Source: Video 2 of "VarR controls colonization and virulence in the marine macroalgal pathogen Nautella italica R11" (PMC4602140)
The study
The authors delete varR, a luxR-type regulator gene, in the marine bacterium Nautella italica R11, which can cause bleaching disease in the red alga Delisea pulchra. They compare wild type, the deletion mutant and the complemented mutant in infection, attachment and biofilm tests.

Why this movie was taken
It belongs to the infection assay. Sporelings grown without bromide, so lacking their furanone chemical defences, were treated with antibiotics, rinsed, inoculated with 10^6 CFU per ml of bacteria and kept at 24°C with gentle shaking for 5 days. According to the text, this file shows a sporeling given the varR deletion mutant; the file itself has no label, so this rests on the file number. Single light-microscope view, with no fluorescent marker described; the authors judge bleaching by local loss of algal pigment. Frame interval and scale are not given.

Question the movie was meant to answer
What is the state of the algal cells and their pigment, and are bacteria seen on the surface, between cells or inside them?

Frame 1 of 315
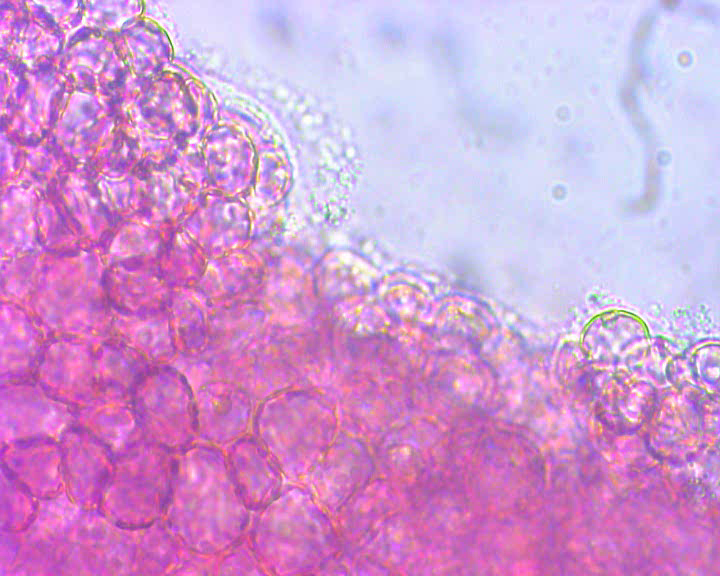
The subject is the edge of a young *Delisea pulchra* thallus, where rounded, walled cells are packed together and joined by an extracellular matrix. Their plastids carry phycoerythrin and other phycobiliproteins on the thylakoids, so pigment reports on the photosynthetic machinery. Normally the alga also deters colonisers with brominated furanones, which in other bacteria interfere with LuxR-type signalling. Without bromide these sporelings lack that defence, and at 24°C R11 is known to enter algal cells without visibly destroying their walls (PMC3230580). The test is whether *Nautella* R11 without VarR can still colonise, invade and bleach the host.

Most of the tissue is still well pigmented, and the inner cells have continuous, rounded outlines, so there is no widespread bleaching or collapse. Cells at the margin are paler and more granular, with pigment gathered in patches. This could be early local pigment loss, but a thinner optical path or naturally less pigmented outer cells would look similar.

Fine granules cluster just outside the outer wall at two places along the edge, probably bacteria held in surface mucilage, though shed cell contents are possible. A third, smaller group of beads lies over or between pigmented cells, inward of the palest marginal cell; its depth cannot be judged. Granules within cells could be plastids, starch or bacteria, and one still frame cannot show motility.

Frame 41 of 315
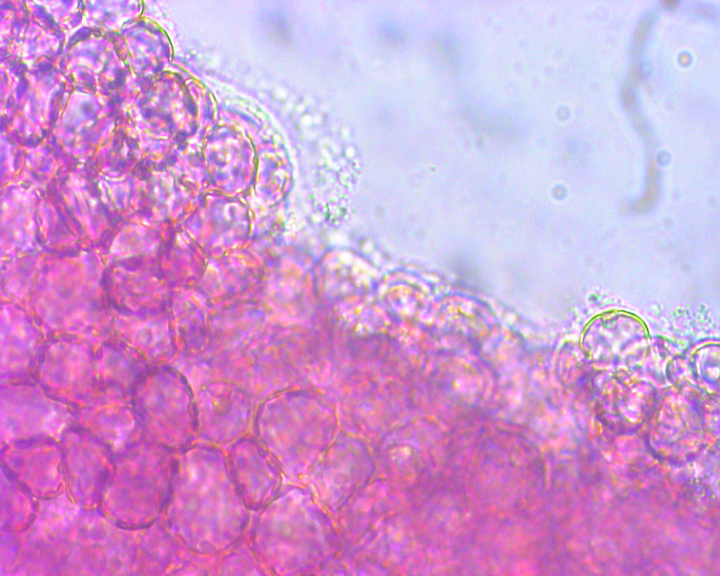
Two cells just beneath the palest marginal cell have moving contents, while the rest of the tissue is still. Small bodies jostle and flicker there, in the upper part of one cell and across about a third of its neighbour, and the walls around them stay put. Such movement could be bacteria inside the cells, or plastids and starch granules jiggling in a watery or dying cell; bodies lying just above or below the cells are also possible. In earlier work, motile bacteria inside transparent algal cells marked R11 invasion (PMC3230580). These two cells are still pigmented and no body crosses a cell, so invasion is possible but not shown.

Inner cells keep their pigment and the pale marginal cells do not burst. With no frame interval, and probably only a short recording after days of exposure, this stillness cannot show whether bleaching is progressing.

The granules outside the outer wall keep their two clusters, as expected if mucilage or a biofilm-like matrix holds them. In the open water a small body travels more than an algal cell diameter away from the margin between the clusters, changing from faint to dark as it crosses focus. It could be a free bacterium, swimming or carried by flow. At least one more pale, blurred body drifts nearby.

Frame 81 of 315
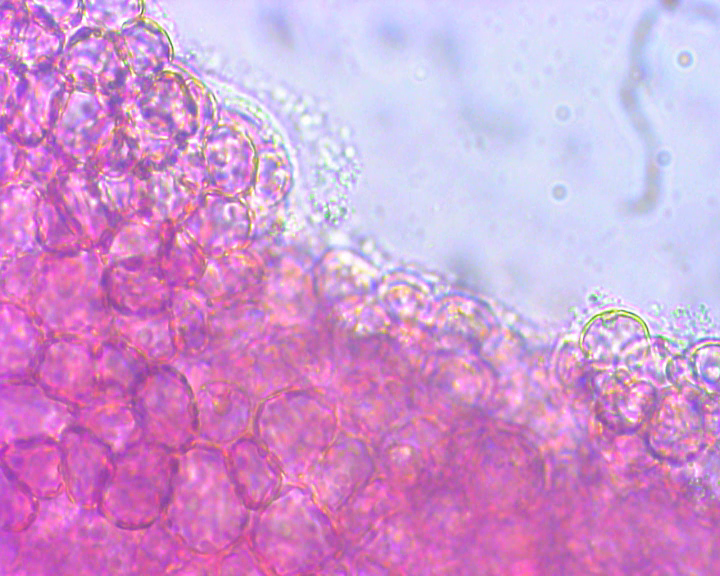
The two pigmented cells beneath the palest marginal cell still contain jostling bodies, while the pale cell itself and the inner tissue are quiet. The movement stays within those two outlines and the cells do not fade, so moving contents and pigment loss are not coupled here over this interval. Bacteria inside, or loose organelles, remain the main explanations.

The palest marginal cell keeps an unbroken, arched outer wall with sparse, granular contents. Its pallor is a standing local state: either pigment lost before recording or a naturally pale surface cell. An intact wall does not show that the cell is alive, nor does it exclude bacterial entry.

Both granule clusters hold their shape outside the wall, which strengthens the case for bodies held in a surface matrix, though not for their being bacteria. The dark speck in the open water has moved on: it travels nearly another algal cell diameter away from the larger cluster while turning from dark to pale as it leaves focus, and then fades. A separate, blurred body drifts more than half a cell diameter outward from near the larger cluster and now shows as a pale round spot. So more than one small body is free in the water, and at least one covers ground faster than gentle jostling would suggest.

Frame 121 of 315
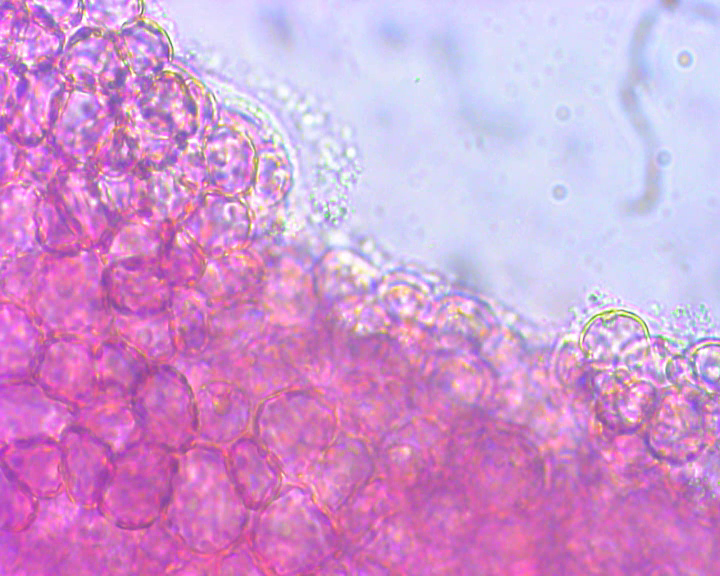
The alga holds its state: inner cells stay pigmented, the pale marginal cell keeps its arched outer wall, and the same two cells beneath it still contain jostling bodies. No body can be followed from the surface into a cell, so pigment loss and invasion gain no new support.

The outer, looser part of the larger granule cluster shifts outward as one near frame 95, by about a sixtieth of an algal cell diameter, and stays there. Its denser part and the cells beneath do not follow. Granules that move together like this are probably held in one soft gel, such as mucilage or biofilm matrix, that gave way slightly; free particles would scatter.

The pale round body in the open water stays within a small area and turns into a sharp dark dot. Movement through the focal plane, perhaps with turning, would produce that switch. It is a different body from the dark speck seen earlier nearer the thallus. Its net shift is only about a seventh of a cell diameter, which fits Brownian motion for now, so it could be a resting bacterium or a suspended particle. Two other pale bodies also wander through short distances. Without a frame interval no speed can be given.

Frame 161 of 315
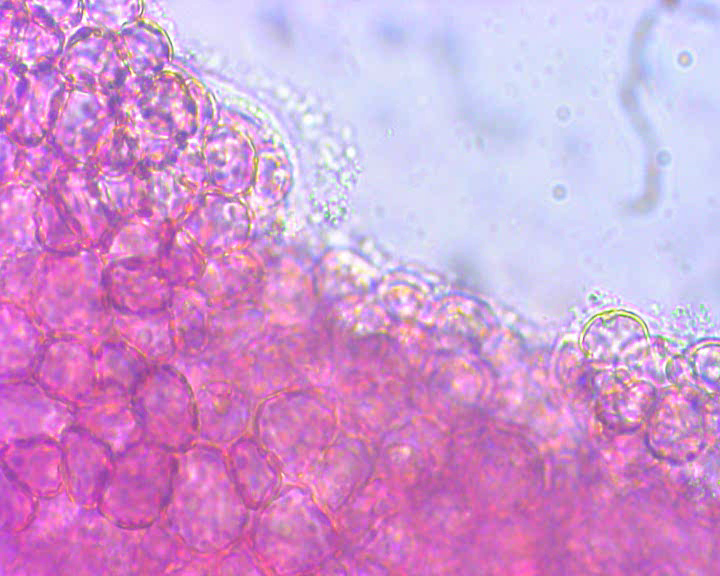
A rod-shaped body, probably a bacterium, travels about one algal cell diameter toward the larger granule cluster. The dark dot lengthens into a short, thin rod, first oblique and then lying nearly along its path, and it can be followed without a break. Before this it had barely shifted. Two other pale bodies in the water move less than half as far over the same interval and in other directions, so a current shared by all of them does not explain the trip. Diffusion alone would rarely carry it so far in one direction. Weak or intermittent swimming is now the better explanation, and earlier work found R11 motile (PMC3230580). A local flow along the thallus remains possible, and one approach is not evidence of chemotaxis. The rod has not reached the surface, so no attachment is shown, and its shape cannot identify the strain.

The sporeling otherwise holds its state. Inner cells keep their pigment and outlines, the pale marginal cell keeps its arched wall, and the two cells beneath it still hold jostling bodies, some of them elongated but out of focus. The surface granules neither spread nor visibly increase, and remain outside the walls.

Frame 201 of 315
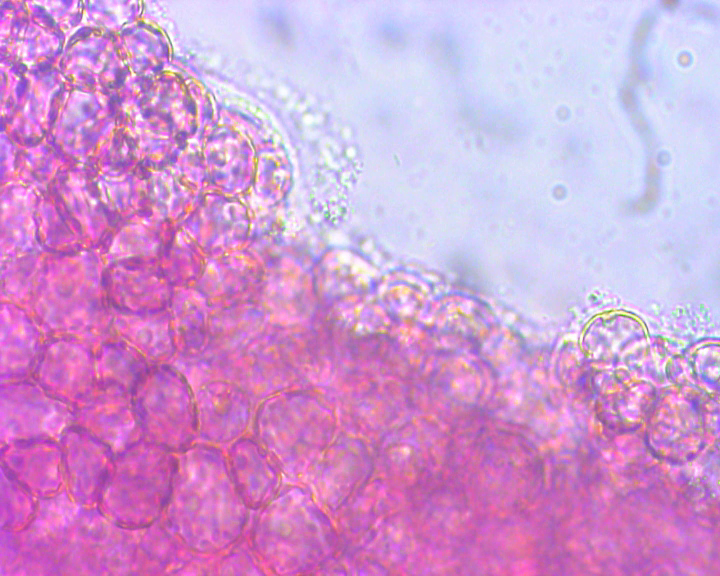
The rod beside the larger cluster turns, pauses and moves on. It shortens to a bright dot, lies crosswise, then swings to stand nearly along its next step, where it shows as a short, thin, slightly oblique rod. A dot becoming a rod and back fits a tumbling rod seen from changing angles. This makes a bacterium more likely than a round particle, and *Nautella* cells are rods, but shape cannot identify the strain.

Its net shift is about half an algal cell diameter, roughly parallel to the margin and no closer to the cluster. The last part of it runs close to the rod's own long axis after a pause. Stop, turn and go is what weak swimming would look like, though rods also diffuse most easily along their length. Because the path bends past the cluster, directed approach to the alga gains no support. It has not attached.

The tissue and its surface granules hold their state: the pale marginal cell keeps its arched wall and sparse contents, the cells beneath it keep their pigment and their jostling contents, and both clusters remain outside the walls. Progressive bleaching gains no support, and the moving bodies in those two cells remain unidentified.

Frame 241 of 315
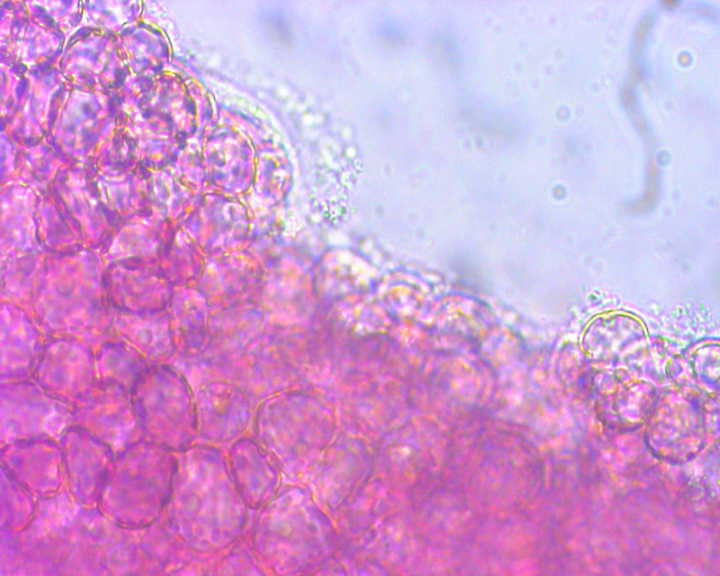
The rod beside the larger granule cluster slows and stays near it. It turns into a compact dark dot by about frame 214, goes on a short way, then comes back by about a quarter of an algal cell diameter, ending as a faint, slightly elongated spot. It remains visible at the end of the interval, about half a cell diameter from the cluster. Turning toward end-on and drifting from the focal plane would explain the changes in shape and contrast. The reversal fits diffusion or a swimmer that has stopped making runs. It is not seen to touch the cluster, so attachment is not shown.

The alga itself does not visibly change. The pale marginal cell keeps its arched wall and the cells beneath it keep their pigment. Movement inside the same two of those cells continues at about the same level and does not spread to their neighbours, so no advancing front of invasion is seen. Granules in both clusters at most jostle in place, as expected if mucilage or biofilm matrix confines them; one at the outer rim of the larger cluster wobbles more than the rest, perhaps a loosely held bacterium. Progressive bleaching remains unsupported.

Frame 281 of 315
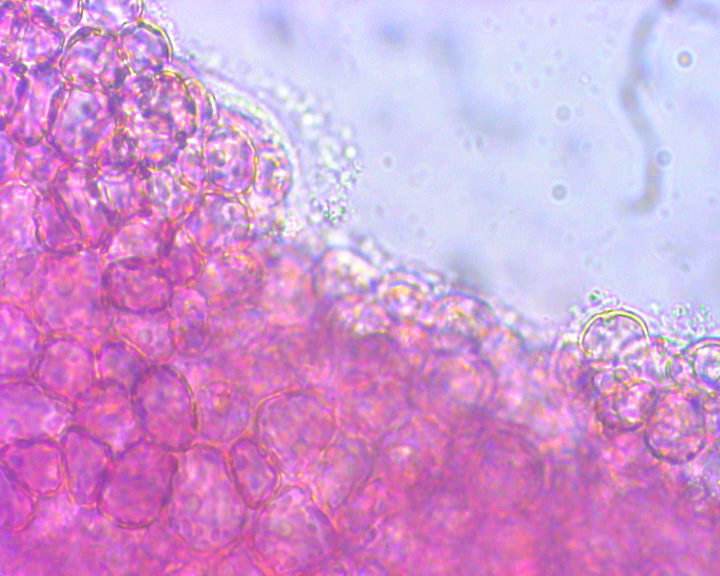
The body beside the larger granule cluster now stays almost in one place. It shows as a round, blurred dark spot about half an algal cell diameter from the cluster, and after a small step it wanders over only about a tenth of a cell diameter. Other free bodies in the water wander several times as far over similar intervals, so this one is probably no longer fully free. It may have come to rest on the slide or be caught at the edge of a clear mucilage around the cluster; neither can be seen. A rod standing on end, slightly out of focus, would look like this. It makes no run, but one body cannot tell us whether the mutant is motile.

The alga and the granules on its surface do not visibly change. The pale marginal cell keeps its arched wall and sparse contents beside pigmented neighbours, and both clusters stay outside the walls without growing. This stability fits matrix-held material, but over an unknown, probably short time it cannot rule out slow bleaching. Bodies still jostle inside the two cells beneath the pale cell. They cannot be told apart as bacteria or organelles.

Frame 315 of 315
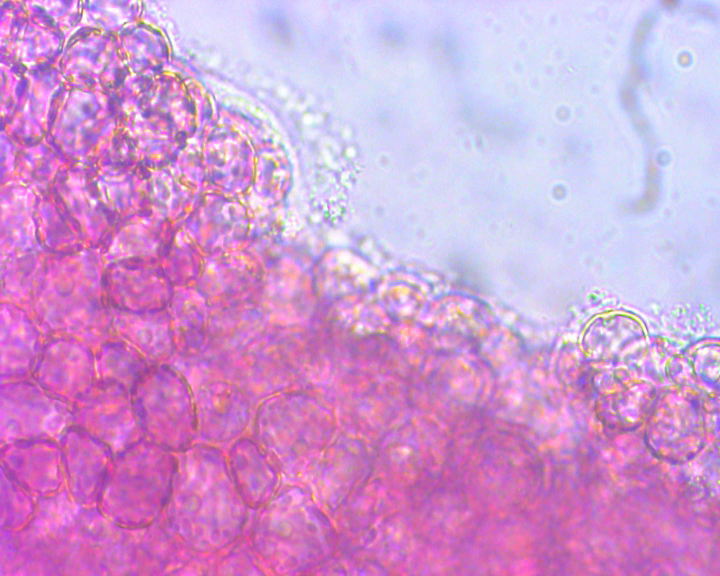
The sporeling ends the recording much as it began. Inner cells keep their pigment and rounded walls, the palest marginal cell keeps its arched wall and sparse contents, and its pigmented neighbours do not fade. The contents of two of those neighbours are still moving. Both granule clusters stay outside the walls without spreading, as expected of matrix-held bacteria or debris.

The body beside the larger cluster is still where it was, shifting by less than a tenth of an algal cell diameter. Such confinement suggests it is held or resting, though it is not seen to join the cluster. Well out in the water another body comes into focus and shows itself as a short rod that turns, with little net travel; it is probably one of the pale spots that wandered there before. At least two rods are therefore suspended near this alga, which makes bacteria likely but does not identify the strain.

Overall, the tissue is largely pigmented with local pallor at its edge, probable bacteria lie on or near the surface, and moving bodies occupy two marginal cells. Colonisation is likely and a limited invasion is possible. One focal plane and no matched wild-type view cannot settle it or show that losing VarR is the cause.

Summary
In the *Delisea* thallus, walled cells sit in a shared matrix, and their phycobilin pigments report the state of the photosynthetic machinery. Grown without bromide, this sporeling lacks furanones, leaving walls, surface mucilage and any other defences to limit bacteria. LuxR-type regulators such as VarR often control genes for colonisation or virulence in other bacteria. R11 itself is motile and at 24°C can enter algal cells without visibly destroying their walls (PMC3230580).

No frame interval is given, so frame numbers are the only times. From frame 1 to 315, the inner cells keep their pigment and rounded walls. Marginal cells are paler and granular throughout, and the palest keeps its arched wall. In two pigmented cells just beneath it, small bodies jostle through the whole recording, while the inner tissue is still. Two granule clusters stay outside the walls without spreading, probably matrix-held bacteria, although debris is possible; near frame 95 the outer part of the larger one shifts slightly as a unit.

Several small bodies are free in the water. One is a pale spot at frame 81, a dark dot at 121, then a rod that travels about one algal cell diameter toward the larger cluster by 161 and turns near it by 201. It stays nearly in place from about 245 to 315. Weak or intermittent swimming fits the trip better than diffusion alone, though local flow is possible. No attachment is seen.

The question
Partly. Frames 1, 81, 161, 241 and 315 all show a mostly pigmented thallus with local pallor at the margin, which could be limited bleaching or naturally pale, thin edge tissue. Granules, probably bacteria, lie on or near the surface in every frame, and rods in the water (frames 127 to 207, and 300 to 315) support bacteria nearby without identifying *Nautella*. A few beads also lie over or between cells inward of the pale cell. Inside cells, moving bodies are confined to two marginal cells that are still pigmented. In earlier work, motile bacteria within transparent cells marked R11 invasion (PMC3230580); here no body is seen to cross a cell, so bacteria and loose organelles cannot be separated. The paper's Video 3, whose strain is not stated in the file, shows such movement in many cells and far more surface material. The recording shows a state, not the course of infection: surface colonisation, with limited invasion possible but unproven. The mutant's identity rests on the file number, and a role for VarR needs matched views of all strains.

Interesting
1. The larger granule cluster lies beyond a curved, pale layer outside the outermost cells (all frames), and its outer part moves as one. The alga may hold microbes away from its walls with mucilage or a lifting cuticle, perhaps shedding them with it. I am moderately sure of the layer and of a shared gel, unsure of its role. Wall and polysaccharide stains with tagged bacteria, followed over days, would test this.

2. The marginal cells are pale next to pigmented neighbours, yet keep their outlines. Pigment loss might precede wall breakdown, or surface cells might simply have fewer plastids. Confidence in either is low. Phycobilin autofluorescence, a viability stain and uninoculated sporelings would separate these.

3. Moving bodies occupy two pigmented cells beside the palest one (all frames), with the pale cell itself quiet. They may be early intracellular bacteria, or plastids and floridean starch granules freed in a failing cell. I am confident of the movement and unsure of its cause. Confocal stacks with tagged R11, iodine staining and uninoculated sporelings would identify them.

